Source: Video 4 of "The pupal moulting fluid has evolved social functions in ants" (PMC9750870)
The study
The authors use the clonal raider ant Ooceraea biroi to ask whether pupae, usually regarded as passive colony members, interact with adults and larvae. They rear pupae in isolation and observe and manipulate small colonies. In this species brood develops in discrete cohorts, and a new cohort of larvae hatches while the previous cohort is at the late pupal stage.

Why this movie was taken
It is an observation of young larvae in the colony setting, together with adults and pupae. The larvae are translucent and have limited mobility. No dye, fluorescent marker or treatment is mentioned for this movie. It is a colour recording; the first frame is a wider view of the group and the last is a close-up. There are no labels, clock or scale bar; frame interval, real duration and magnification are not stated. Many frames are repeats, so playback speed is uncertain.

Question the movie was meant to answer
Where are young larvae in the colony, how are they positioned relative to the other ants, and what do they do there?

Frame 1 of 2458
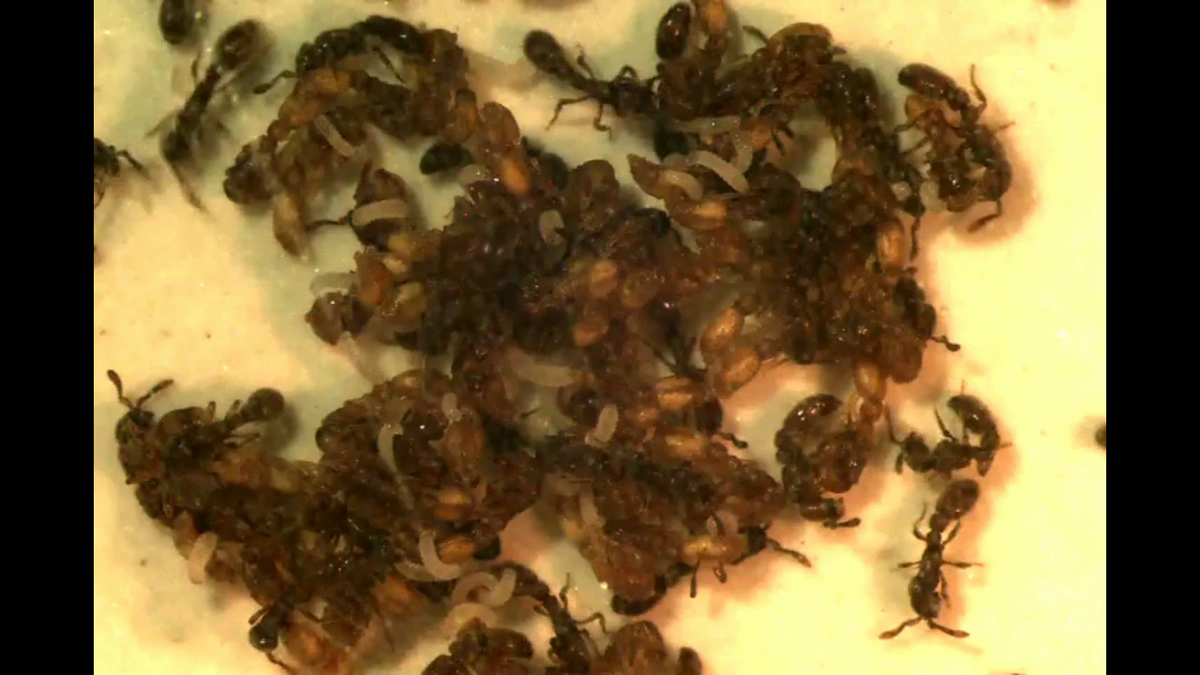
This is a colony of the clonal raider ant, a queenless species whose workers reproduce asexually and in step, so each brood cohort ages together. Adults normally carry, groom and arrange the brood, because larvae can bend and feed but barely travel and pupae cannot walk or feed. In other work on this species, larvae suppress the adults' egg laying and pupae allow it to resume, which is why young larvae hatch when the previous cohort is nearly ready to emerge. The movie probes what that overlap means for the hatchlings: whether pupae are just neighbours or something the larvae use.

The colony is at that overlap now. Dark, long-legged adults stand over and around a dense pile of brown, compact bodies, many of them probably late pupae whose cuticle has already tanned, with legs folded and abdominal segments visible. Pale, soft larvae lie scattered through the pile, several draped along or curled against these bodies, and few if any lie alone on the open floor. Adults have probably placed them there, since larvae could hardly disperse themselves this way. Their mouthparts are not resolved, so contact is evident but feeding is not. Warmth, humidity or simple crowding could also explain the arrangement.

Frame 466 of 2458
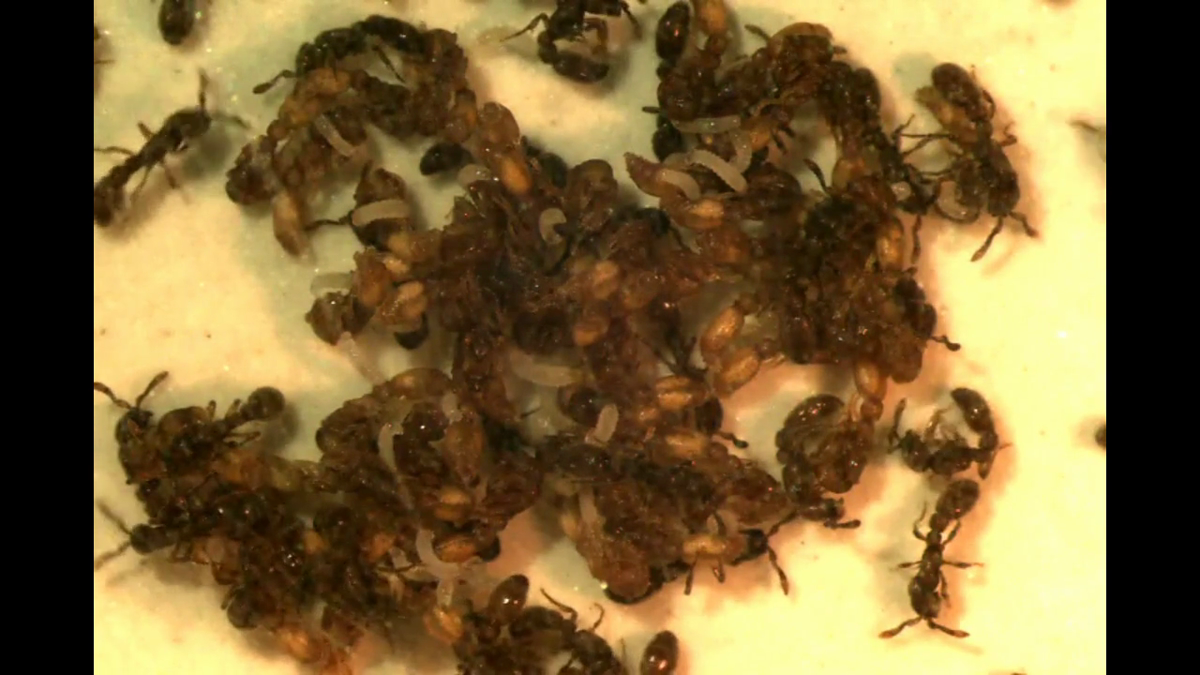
The young larvae stay put while the adults move around them. Most of those draped on the central and upper bodies keep the same place and nearly the same posture, including the one lying across a pupa at the upper edge and the pair side by side nearby. Such steady contact would suit larvae feeding at the pupal surface, but poorly mobile larvae merely resting there would look the same.

Adults do the rearranging. Workers climb through the lower-left cluster until one's head projects past its edge, and the larva there becomes hidden beneath them. At the lower margin, the curled larvae are partly covered or displaced as workers shift among the brood. In the upper gap, a larva lies outstretched on bare floor beside the cluster, so the earlier "few if any" holds only loosely. A worker turns back toward it and lingers there, and the larva is then curved into an arc in nearly the same place. The worker may have nudged it or it may have curled itself, but it was not picked up. This fits ordinary brood tending, though grooming is not resolved.

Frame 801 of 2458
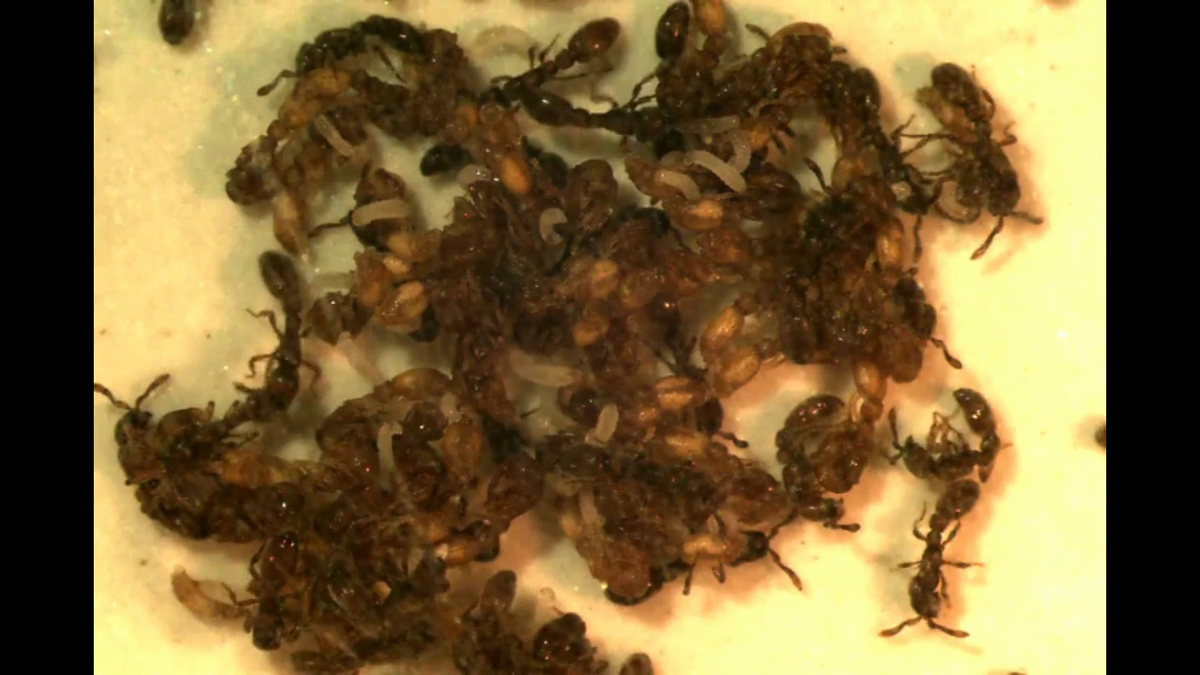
The workers are inspecting the brood pile without dislodging most of its larvae. One forager-like adult walks in along the pile's outer left edge and probes the lower-left cluster. It then turns its head into the gap beside a pale larva, lingers, and returns to the cluster. The larva stays where it was, so this was probably antennal checking or brief grooming rather than transport, though the contact itself is not resolved.

The larvae on the central and upper bodies again barely shift, which strengthens the case for stable attachment or resting but still does not show feeding.

Handling remains uneven. In the lower-left cluster, workers keep shifting among the brood: a pale tan body, possibly a pupa, comes to protrude at the outer edge, and the curled larvae at the lower margin are no longer visible, probably covered or moved. The curved larva in the upper gap stays on the floor throughout, even as two workers come down beside it, meet there, and turn their heads to the clusters on either side. Being loose therefore does not bring immediate retrieval.

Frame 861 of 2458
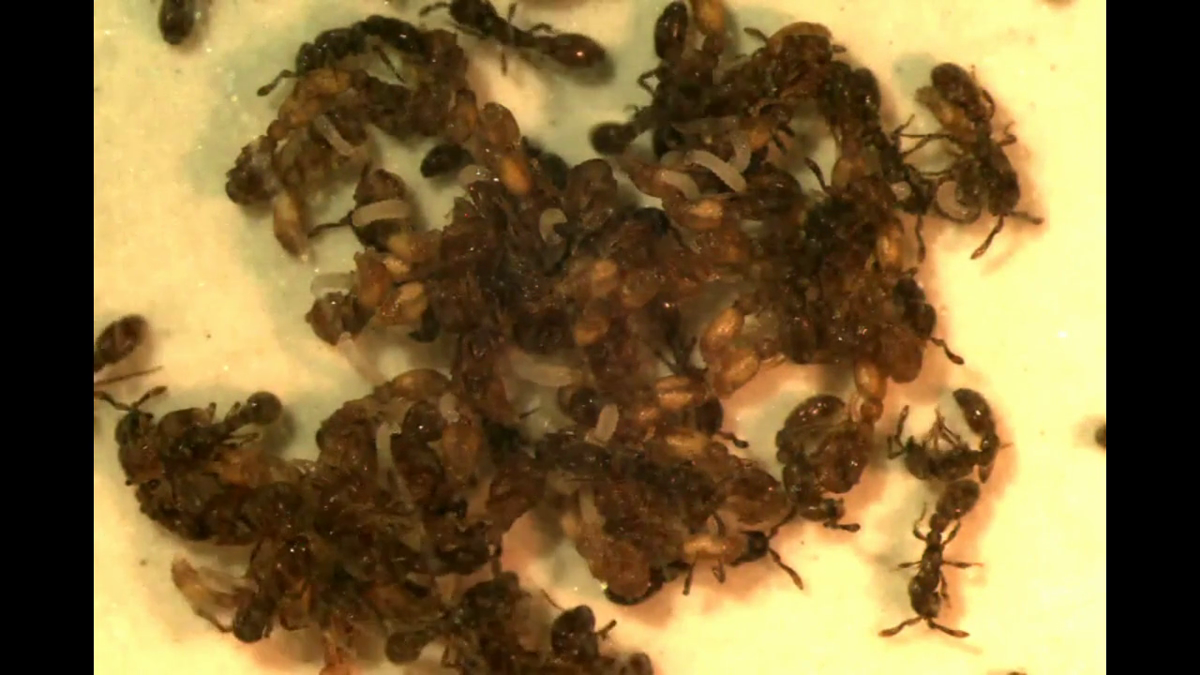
Two workers finish visits to the pile with apparently different outcomes. The forager-like adult on the left turns from the lower-left cluster, passes head to antennae with a worker at its edge, and walks out of view with no visible brood. The larva in the neighbouring gap remains in place and is now plainly exposed, which supports a check rather than transport.

In the upper gap, the curved larva disappears from the floor as the worker beside it turns and walks off toward the upper edge. The vacated floor is then clear, so the worker probably carried it away, although its mandibles are not resolved. Another worker withdraws from that gap into the upper-right cluster, covering one of the larvae there.

Most larvae draped over the central bodies still barely shift. Adults may therefore leave larvae resting on pupae alone while relocating a loose one, but a single probable removal cannot establish such a preference.

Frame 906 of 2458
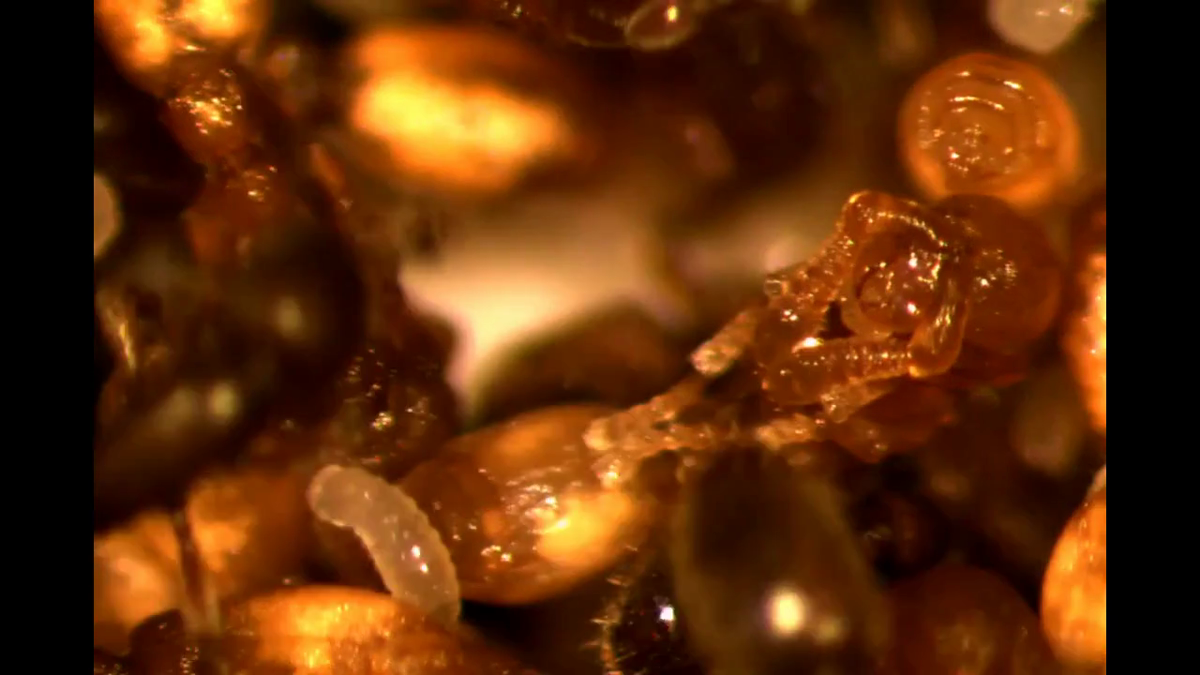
The close-up now shows the intimate contact between generations that the wide view could only suggest. Until the cut, workers kept shifting along the lower margin and in the upper cluster while the draped larvae stayed put. The close-up cannot be matched to a particular larva, so its new position is not movement.

The brown bodies here include tanned pupae without cocoons: one holds its jointed appendages folded against its body, and another turns its ringed gaster tip outward. This firms up the earlier identification. A translucent, segmented, legless larva lies along the gaster of one pupa, with one end reaching a neighbouring body and the other rounded end free.

The pupal surfaces glisten. In insects generally, moulting fluid separates old from new cuticle late in development, so a film here could be food for a larva that cannot forage, but smooth cuticle shines too. The larval mouthparts are not resolved, so contact is shown and drinking is not.

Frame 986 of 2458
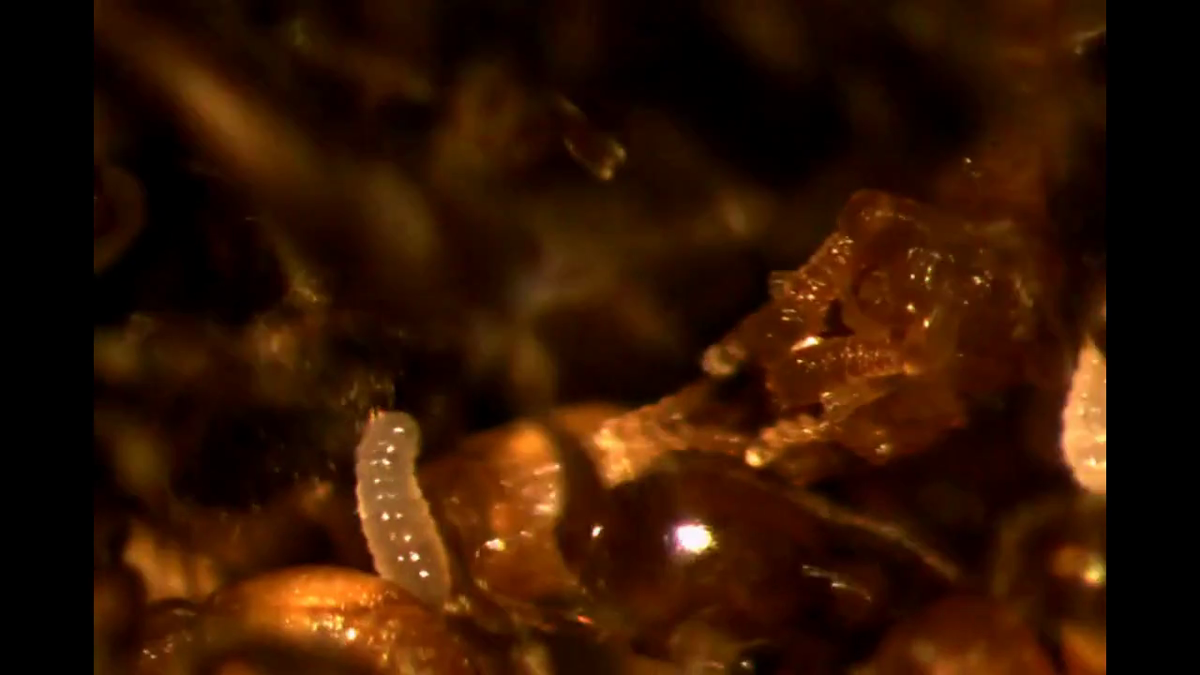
The larva keeps its lower end fixed against the pupae while its free end swings, so it is anchored at one end and flexible at the other. The body first straightens from its curl, then stands nearly upright, with most of that shift coming after a worker has walked over it. The larva's own body-wall muscles could drive this, but passing adults could also have pushed it. This refines my earlier picture: the larva is propped beside the gaster more than lying along it.

Workers repeatedly come close. A thin appendage reaches the free tip early on, another crosses the body later, and bristly tips lie near the raised end at the close. These could be antennal checks or incidental leg contacts, and none dislodges the larva.

The free end briefly shows a neck-like constriction, so it may be the head. If so, this larva is not drinking from the pupa at its base and may be searching or soliciting. If the head is instead at the hidden lower end, feeding remains possible.

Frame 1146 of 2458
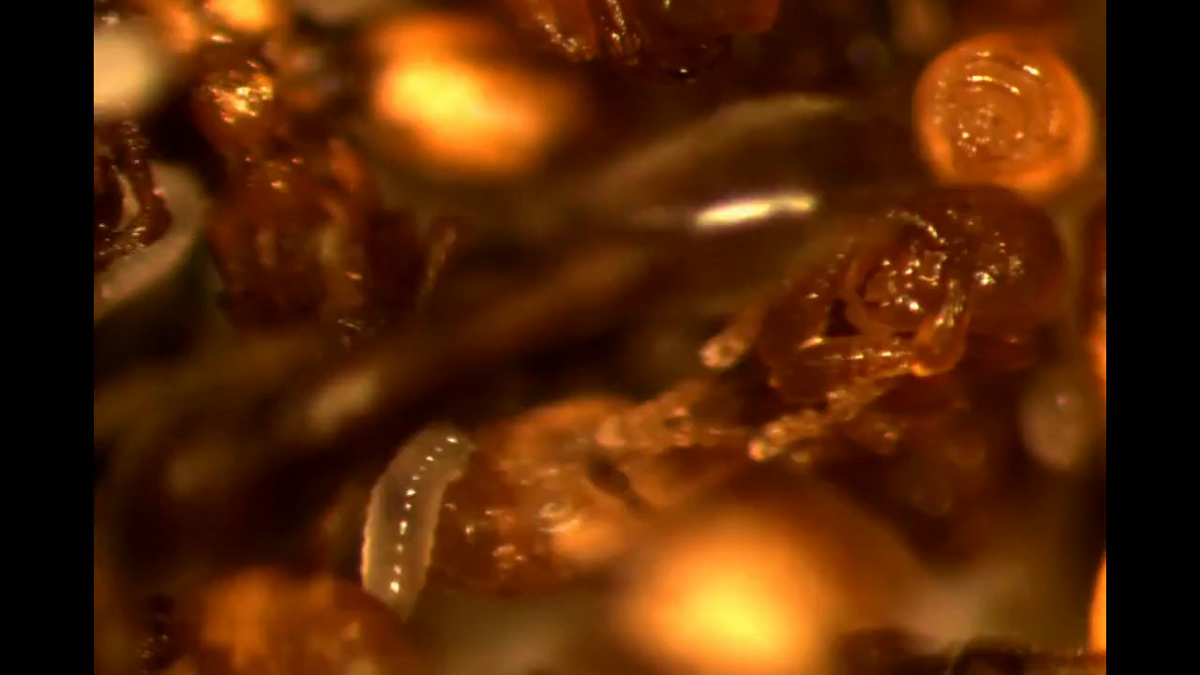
The larva now bends its free end toward the neighbouring pupa's gaster, while its lower end stays roughly in place among the brood. It begins upright with a rounded, head-like tip; workers then cover that tip, and the larva emerges already curled over toward the pupa. The start of the bend is therefore unseen and could have been helped by the workers. The larva then holds the hook with its whole length in view, even as a worker's appendage crosses it and a worker's gaster passes close by, so its own body-wall muscles probably maintain it.

After workers hide it again, the larva reappears stretched thin and tilted, its tip meeting or overlapping a worker above. That could be mouth contact, grooming or a tug; none is resolved. Once the worker moves off, the larva is shorter and thicker again, still anchored below, with its tip against the edge of the pupal gaster.

The knob strengthens the case that the free end is the head. If so, the mouth can reach this pupa, so feeding there becomes plausible, but no mouthpart movement or fluid uptake is visible.

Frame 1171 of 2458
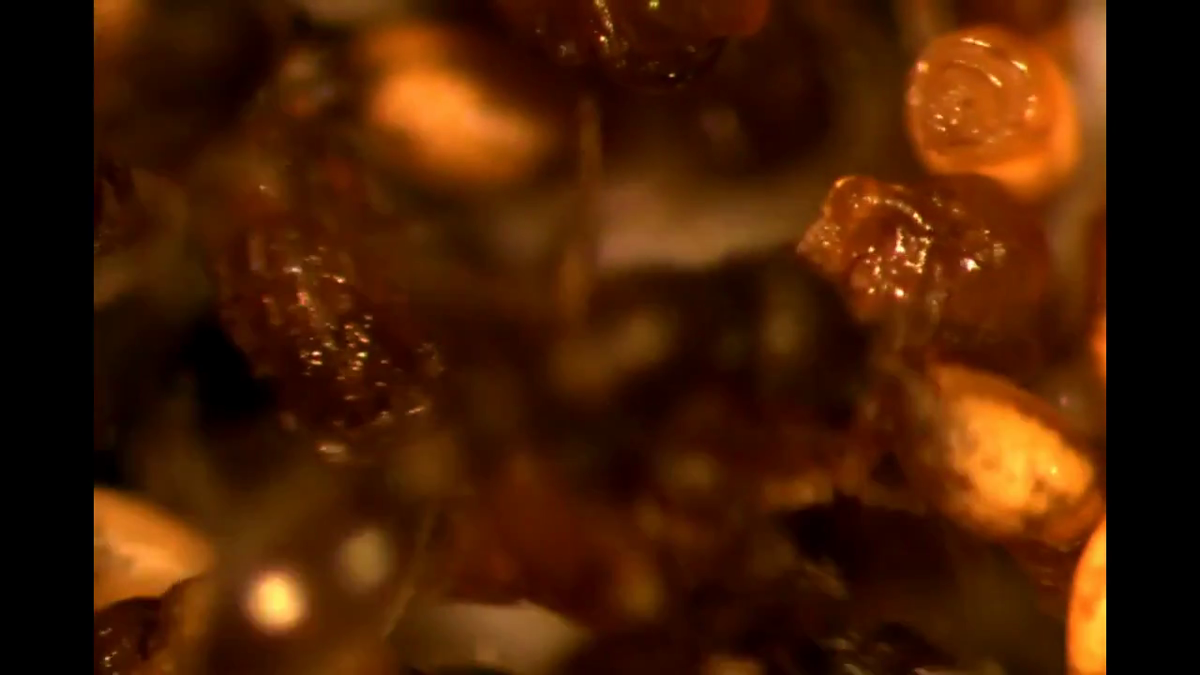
The larva sways its head away from one pupa and toward another brown, glistening body, probably also a pupa, so its reach spans more than one neighbour. After a worker briefly covers it, the larva reappears nearly straight with a distinct rounded knob and narrow neck, which makes the free end very likely the head. The head then sits beside or against the lower end of that second body and stays there as the trunk tilts and workers close over it. That could be feeding, searching or chance contact; mouthparts are still unresolved.

Workers meanwhile crowd into the space by the original pupa, hiding its gaster and perhaps shifting it, so the tilt may be partly their push. They cover the larva from its base upward until the head alone remains visible, then nothing. The larva is hidden, and carriage is not shown. If the head does sample different pupae, anchoring at the rear would let a barely mobile larva do so without crawling.

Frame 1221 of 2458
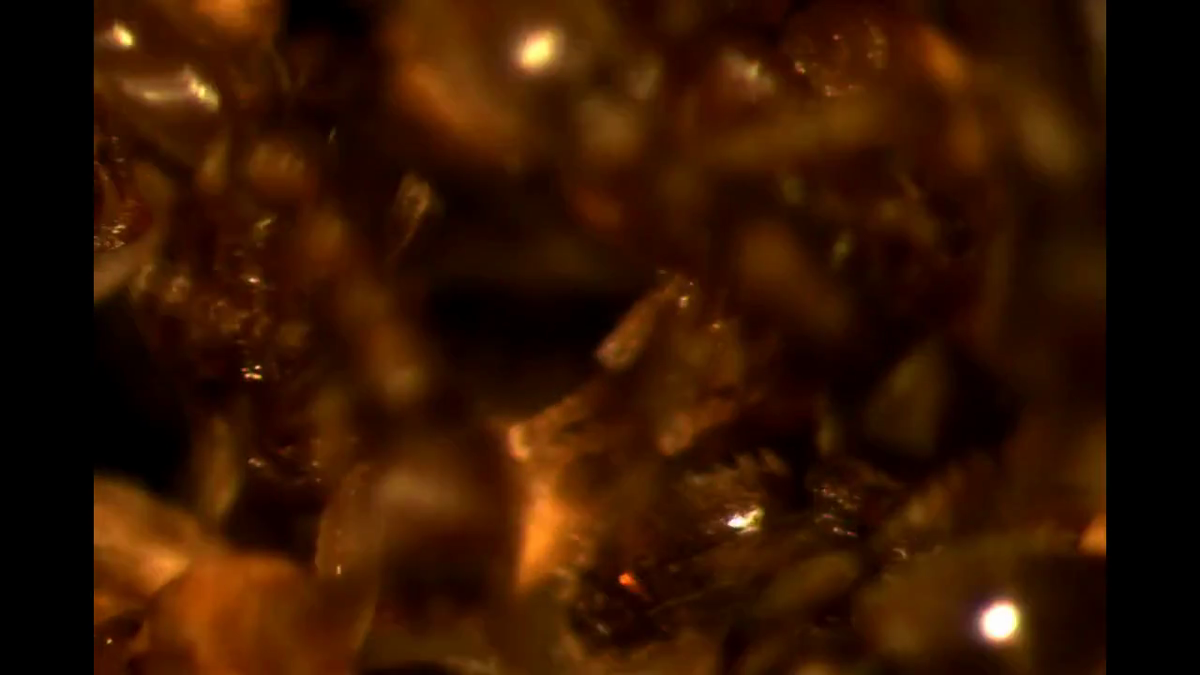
The larva was only covered, not carried off. It re-emerges rooted at the same place among the brood, with its head now bent back toward the first pupa. Having leaned to the other neighbour before, it therefore seems to alternate between bodies from one anchored base. As workers draw back and expose that pupa's gaster, the larva tightens its bend and tucks its head down against or behind the gaster's near edge. The pupa hardly shifts while the hook deepens, so contraction of the larva's own body wall is the likeliest cause. This is the posture expected of a larva feeding at a pupal surface, but the mouth is hidden and searching would look similar.

A worker's slender appendage then comes down across the bend. The larva next appears more upright and less hooked, still based in place, so the touch may have disturbed it or simply coincided with its release. Workers finally crowd over both larva and pupa, leaving at most a faint larval outline near the base.

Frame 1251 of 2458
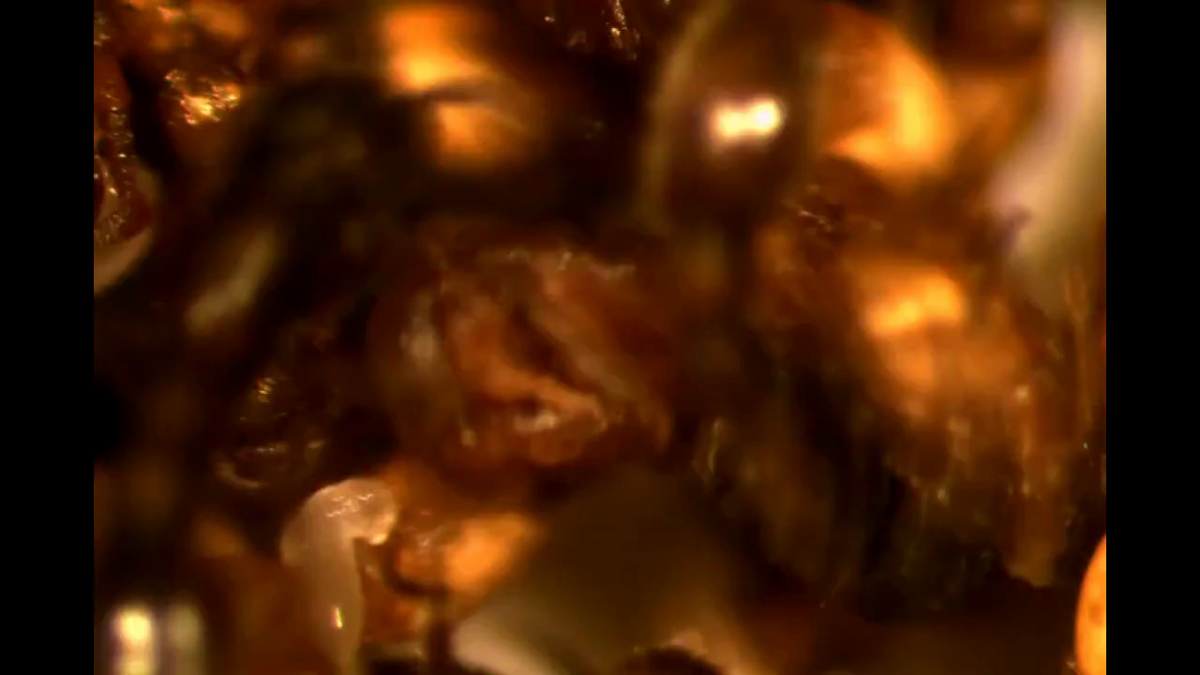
The larva keeps its base in place and folds its head back toward the first pupa, the third such bend, so returning to this neighbour looks repeated rather than accidental. It is upright beside the lower end of the second pupa as the covering workers part, then arches over. Workers' legs briefly veil it, and it reappears with its head hooked sharply onto or just in front of a brown surface where the first pupa's gaster lay. The hook persists with no worker visibly pressing on the head, which favours the larva's own muscles. The head is now clear, but the mouthparts are not, so drinking remains unproven.

Workers are meanwhile reshuffling the neighbouring brood. A reddish, rounded body, probably a pupa with folded appendages, comes into the gap near the larva and appears to turn, while another brown body is exposed farther from it. The larva's immediate site survives this disturbance, so it can keep access to a pupa while workers rearrange others nearby.

